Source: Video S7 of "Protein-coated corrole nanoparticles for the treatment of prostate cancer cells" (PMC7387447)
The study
The authors coat corroles (fluorescent, porphyrin-like molecules) with human serum albumin (HSA) to make nanoparticles, add these to cultured human DU-145 prostate cancer cells and follow what happens to the corrole and the cells. The main compound is a gallium complex, (2)Ga; (2)H3 is the same corrole without the metal.

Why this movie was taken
To compare the metal-free form with (2)Ga over a longer period. Live DU-145 cells are filmed with (2)H3/HSA nanoparticles. Single grey-scale panel; brightness is presumably corrole fluorescence (the text gives CFP-filter excitation and Cy3-filter emission for (2)Ga, IN Cell Analyzer 2000, ×20 objective). There is no separate cell marker. The dose is not stated for this movie. The printed clock runs from 00:00:00 to 00:40:00 in the usable frames, read here as hours:minutes:seconds; the text refers to 1 h of incubation. No scale bar.

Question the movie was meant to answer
Does corrole fluorescence associated with the cells change over time after the metal-free nanoparticles are added, and if so, where and in how many cells?

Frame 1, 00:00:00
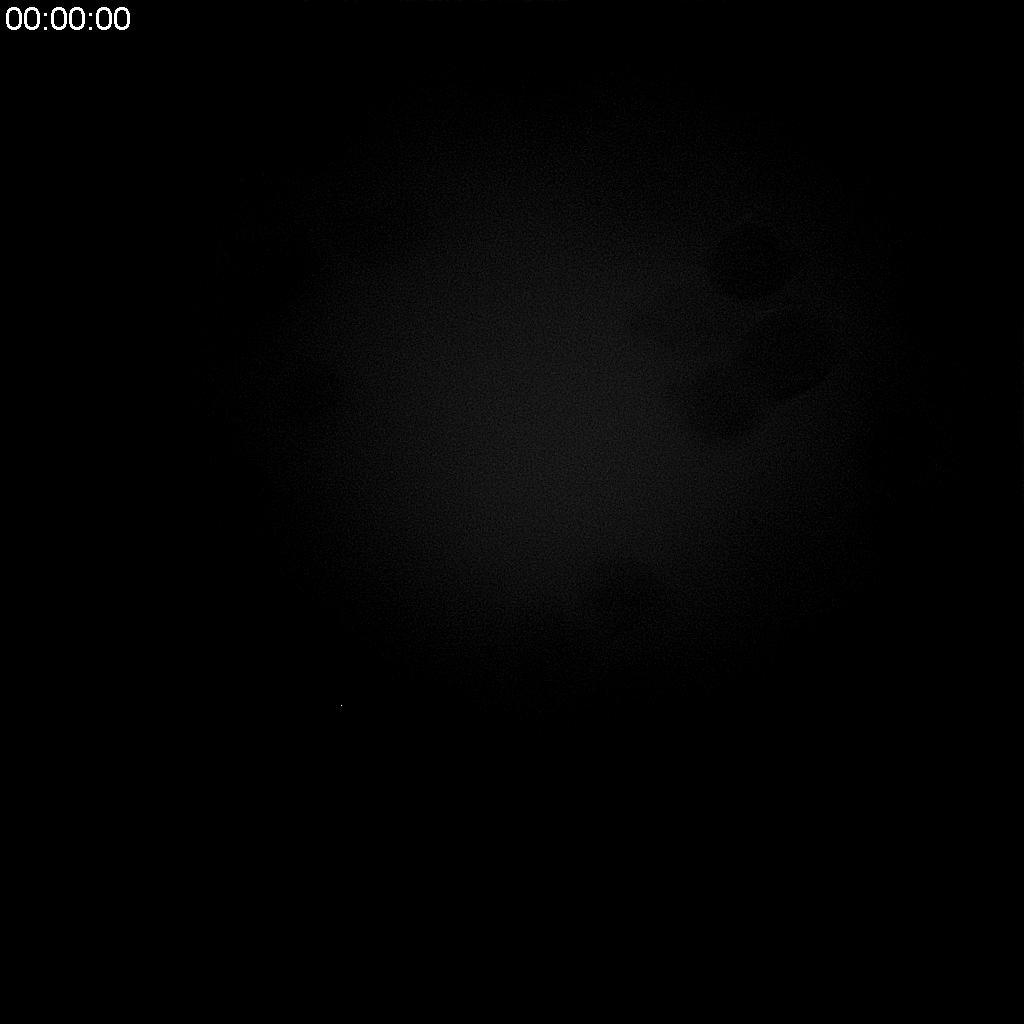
DU-145 cells, an adherent prostate carcinoma line, are bathed in particles made of the metal-free corrole (2)H3 coated with human serum albumin. The albumin keeps the hydrophobic corrole dispersed and gives cells a protein surface to handle. In other cancer cells, albumin is taken up by macropinocytosis and receptor-linked endocytosis, then sent to endosomes and lysosomes. Corrole could also leave its coat and partition directly into membranes. The experiment asks whether corrole accumulates in the cells, how fast and in how many, without the gallium of (2)Ga.

At the start, the corrole is mostly outside the cells. The medium carries a weak, diffuse glow, and about seven or eight rounded bodies, presumably cells, stand out as darker silhouettes, including a cluster of three with a fainter neighbour. Their plasma membranes apparently still exclude the dye, and the thick, rounded cells displace the most fluorescent medium. The fainter one may be flatter or out of focus; well-spread cells could be present but unseen. No cell shows a clear bright rim or internal spots, so neither surface binding nor uptake is detectable yet. The central brightness probably reflects uneven illumination, so cells should be compared with the medium beside them.

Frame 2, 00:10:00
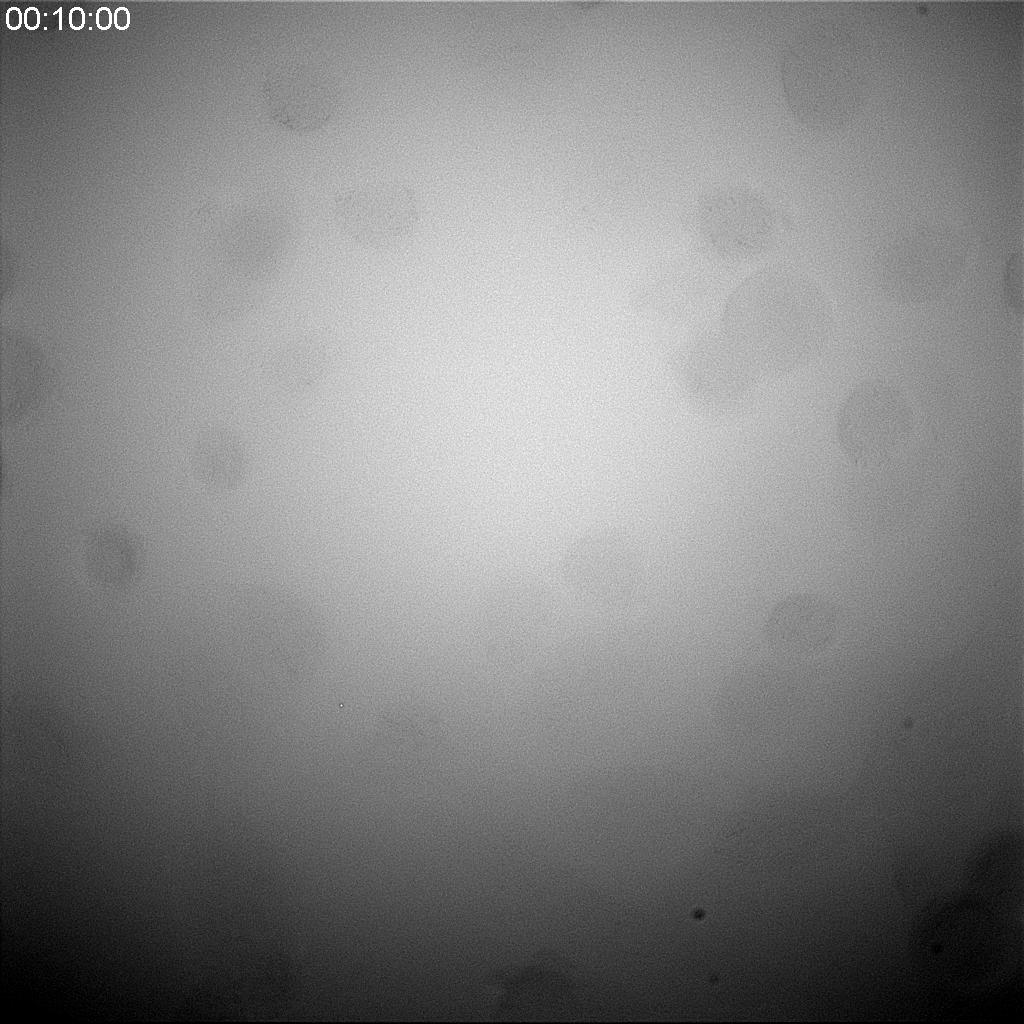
The DU-145 cells still hold less corrole signal than their surroundings after ten minutes: most bodies read about 2–8% below the adjacent medium. Fluorescence across the whole field has jumped, but cell-free medium brightens too, so the rise cannot be read as uptake. The display cut most of the first frame to black; judged from the illumination gradient, the real rise is probably nearer two- to threefold than the tenfold it appears. More dispersed (2)H3/HSA may have reached the imaged volume, or self-quenched corrole may have loosened within its coat; (2)Ga is strongly quenched in albumin particles (PMC6381154). A change in exposure, scaling or focus could contribute.

About thirty cells are now discernible, mostly rounded, with a few broader, flatter ones, so the earlier count was limited by weak signal. The cluster of three and its fainter neighbour keep their arrangement, without obvious blebbing or detachment. The cells have shifted the same way by roughly half a diameter, probably dish movement.

The silhouettes look much shallower, but most of that is the changed black level: scaled to the medium's gradient, the shortfall is little changed in some cells and at most about halved in others. Some corrole may have bound to or entered cells, and the faint neighbour is now level with the medium, but focus also changed. Only faint, partial pale edges and no endosome-like spots appear, so accumulation remains unproven.

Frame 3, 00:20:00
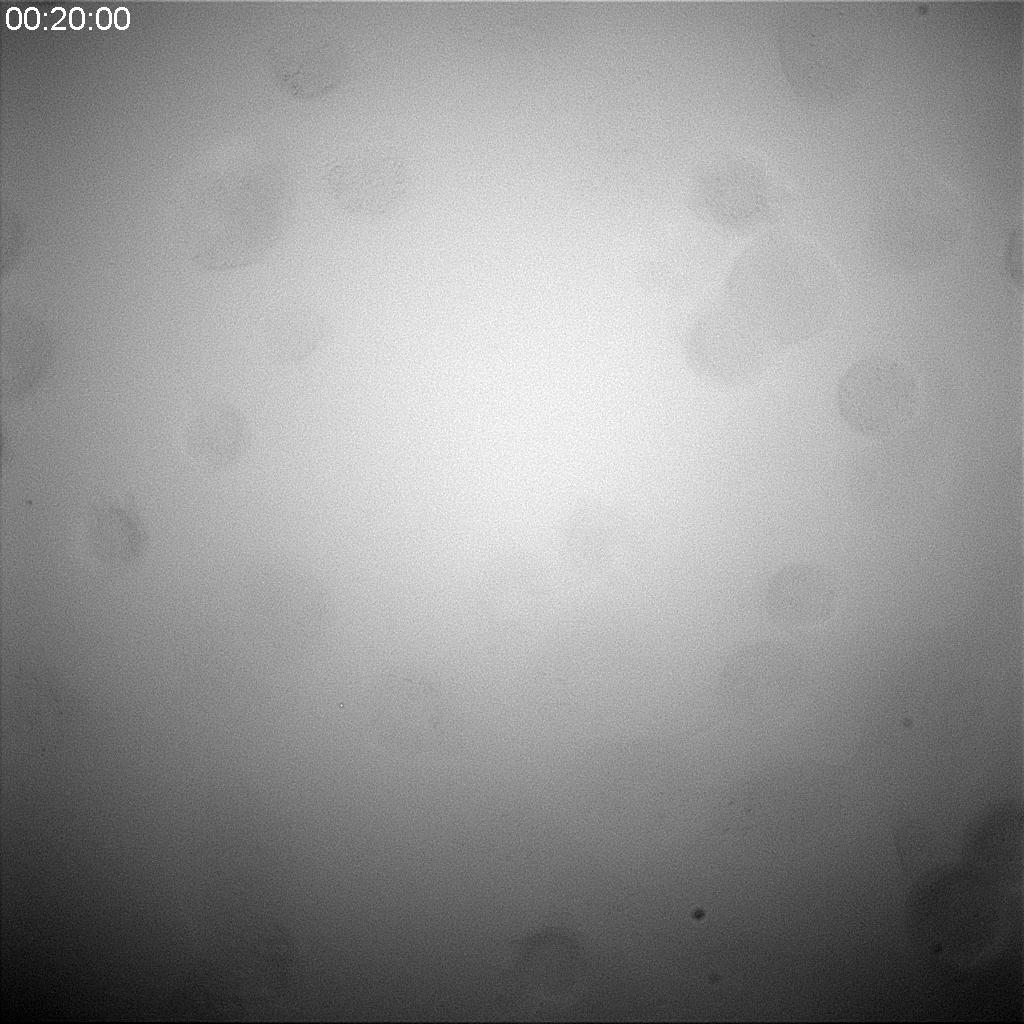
The DU-145 cells still hold less corrole signal than the medium at 20 minutes, so net accumulation of (2)H3 remains undetected. Fluorescence has risen again across cell-free areas, far less than in the first ten minutes, and by nearly the same amount in the dim margins as in the bright centre. Extra fluorescent corrole should add more where the illumination is stronger, so this even lift looks more like a shifted baseline or stray light than further dispersion or unquenching. The centre is close to the display's upper limit but has not reached it.

Some silhouettes near the centre have almost merged with the medium. Corrole entering or coating those cells could do this, but so could the baseline lift or glare. The clustered cells show pale edging at best. A diffuse patch a few per cent brighter than the medium lies beside a marginal cell that has a blurred body over it. Pooled corrole is possible, but the paired dark and bright areas fit refraction by an out-of-focus cell better. No bright endosome-like spots appear.

Nearly all cells have shifted together in one direction while fixed specks stayed put, so the dish moved rather than the cells migrating. The marginal cell looks broader with a clearer margin, possibly spreading, though a focus change is likelier. No blebbing or lysis is evident.

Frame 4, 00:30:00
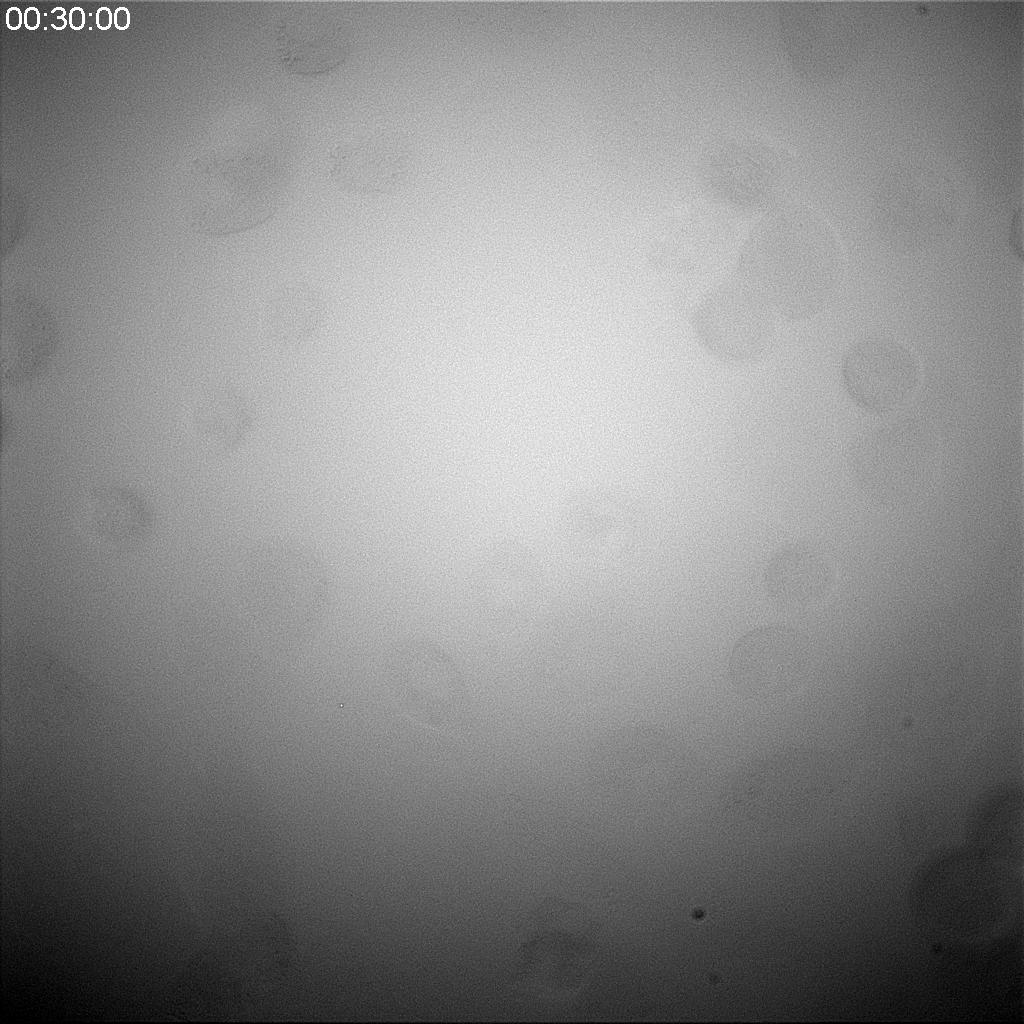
The DU-145 cells show no general gain of (2)H3 at 30 minutes: most bodies remain slightly darker than the medium. Fluorescence has fallen a little, in the same proportion across cell-free areas, instead of rising further. Bleaching, particle settling or a change in lamp output or scaling could each explain this. Depletion by uptake is less likely, because the cells show no matching gain.

Several cells now have clearer margins and thin pale rims, notably the isolated round cell beside the cluster, the largest cluster cell and an oval cell below the centre. Corrole-albumin bound to the plasma membrane could produce such rims, but they are partial, lie mostly on the side facing away from the bright centre, and sharpened together, so refraction with a small focus change is likelier.

The cluster's faint neighbour has dark grains and a surround now about 1% brighter than expected for medium, and the patch beside the marginal cell persists. These are weak candidates for corrole signal, but light bent by adjoining thick cells could produce both. Near the centre, one rounded cell has a slightly paler middle and the cell below it a pale middle within a dark ring. A rounded body acting as a lens is at least as likely as internal corrole. Fine dark grains in some cells may be organelles that exclude dye.

The cells again shifted together while fixed specks stayed put, so this is dish drift, not migration. The cluster persists, without obvious blebbing or lysis.

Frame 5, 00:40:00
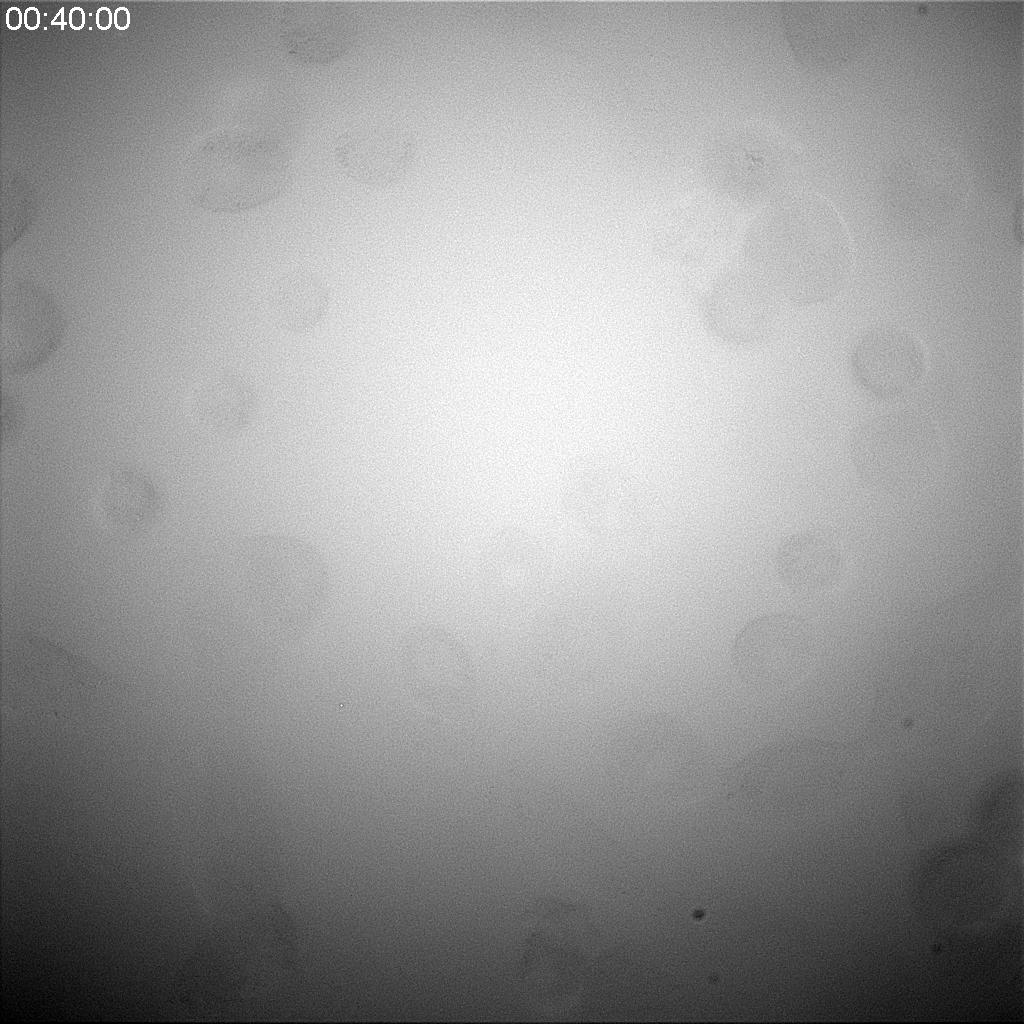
The DU-145 cells still show no general gain of (2)H3 at 40 minutes: most bodies stay about 1–5% darker than the adjacent medium. Fluorescence in the cell-free centre has risen again to near the display limit. The dip and rebound both rescale the whole field almost uniformly, which argues against steady bleaching, settling or depletion as the sole cause; fluctuating illumination or display scaling is more likely, though continued corrole dispersion could contribute.

One rounded cell near the centre, uniformly darker than the medium at 10 minutes, now has a small central spot slightly brighter than the medium. This is the best candidate for internal corrole, for example a perinuclear pool, but a bright centre inside a darker ring is also what a rounded cell produces when it focuses light like a lens. The brighter patches beside the faint cluster neighbour and the marginal cell persist without clear growth. The largest cluster cell has a sharper pale rim, but mainly along its free side, again favouring refraction over even corrole binding to its membrane.

The persistent silhouettes, without obvious blebbing or lysis, suggest that these cells remain largely intact, although no viability marker tests this.

Modest uptake could still be hidden beneath fluorescence from the unwashed medium. This movie therefore sets no reliable uptake rate or fraction of positive cells, and cannot by itself show a difference from (2)Ga.

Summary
DU-145 cells are bathed in (2)H3 coated with albumin, which keeps the hydrophobic corrole dispersed. In other cancer cells, albumin enters by endocytosis; corrole can probably also pass directly into membranes. Accumulation should make cells brighter than the medium, first at their rims or in endosome-like spots.

At 00:00 the medium glowed weakly and the cells excluded the signal, appearing as dark bodies. By 10 min fluorescence had jumped, in cell-free medium too, probably two- to threefold once the clipped black level is allowed for. Corrole dispersion, unquenching or changed acquisition explains this better than uptake. The further rise at 20 min was an even baseline lift; the dip at 30 and rebound at 40 rescaled the whole field, suggesting unstable illumination or scaling. Most cells stayed 1–8% darker than nearby medium from 10 min onward. Their shallower contrast owes much to the changed black level and focus. Thin pale rims at 30 and 40 min were partial and mostly faced away from the illumination centre, favouring refraction over corrole binding. The clustered cells stayed together without obvious blebbing or lysis. The cells' shared displacement was dish drift.

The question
Partly, and only for the signal visible above background. Fluorescence over the cells rose after 00:00, but the medium rose as well, so the movie shows no general cell-specific gain. The few candidates are a small central spot in one rounded cell, slightly brighter than medium at 40 min, and weak patches beside the cluster's faint neighbour and a marginal cell. Lens effects could produce all of them, so the number of corrole-positive cells cannot be determined. Frames beyond 40 min, to 01:30, show the same picture.

Companion movies help. In a 10-min (2)H3/HSA movie, silhouettes became shallower within one 30-s step, together with a whole-field jump, yet measured cells never exceeded the medium. In the (2)Ga/HSA movie (20 µM), measured cells had nearly complete bright rims at the start, outshone the medium by 2 min and exceeded it by roughly 15–60% at 6 min. Uptake that strong would be visible here too despite unwashed dye. The contrast suggests weaker or dimmer (2)H3 accumulation, but doses, brightness per molecule and display settings are not matched, and slow uptake is not excluded.

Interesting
First, cells differ in contrast: some nearly merge with the medium while the small round cell at the left stays darker (20–40 min). Unequal corrole entry is possible, but differences in thickness, focus or local glare are likelier; confidence is low. Washing, confocal sections and a membrane or volume marker would separate these, and test the central spot.

Second, most visible cells are rounded, whereas DU-145 cells usually spread on culture plastic. A few flat, spread cells do show faintly toward the field margins. The companion movies also start with mostly rounded cells, so the shape is probably not a response to the metal-free corrole (moderate confidence). The cells may be recently plated or weakly attached. Phase contrast before and after dosing, with untreated and albumin-only controls plus adhesion and viability markers, would test this.

Third, fine dark grains appear in several cells, including one in the cluster, from 10 min and more clearly at 30–40 min. They could be vesicles or lipid droplets that exclude or refract light; confidence is low because focus also changed. Lysosome and lipid-droplet dyes with matched transmitted-light imaging would identify them.

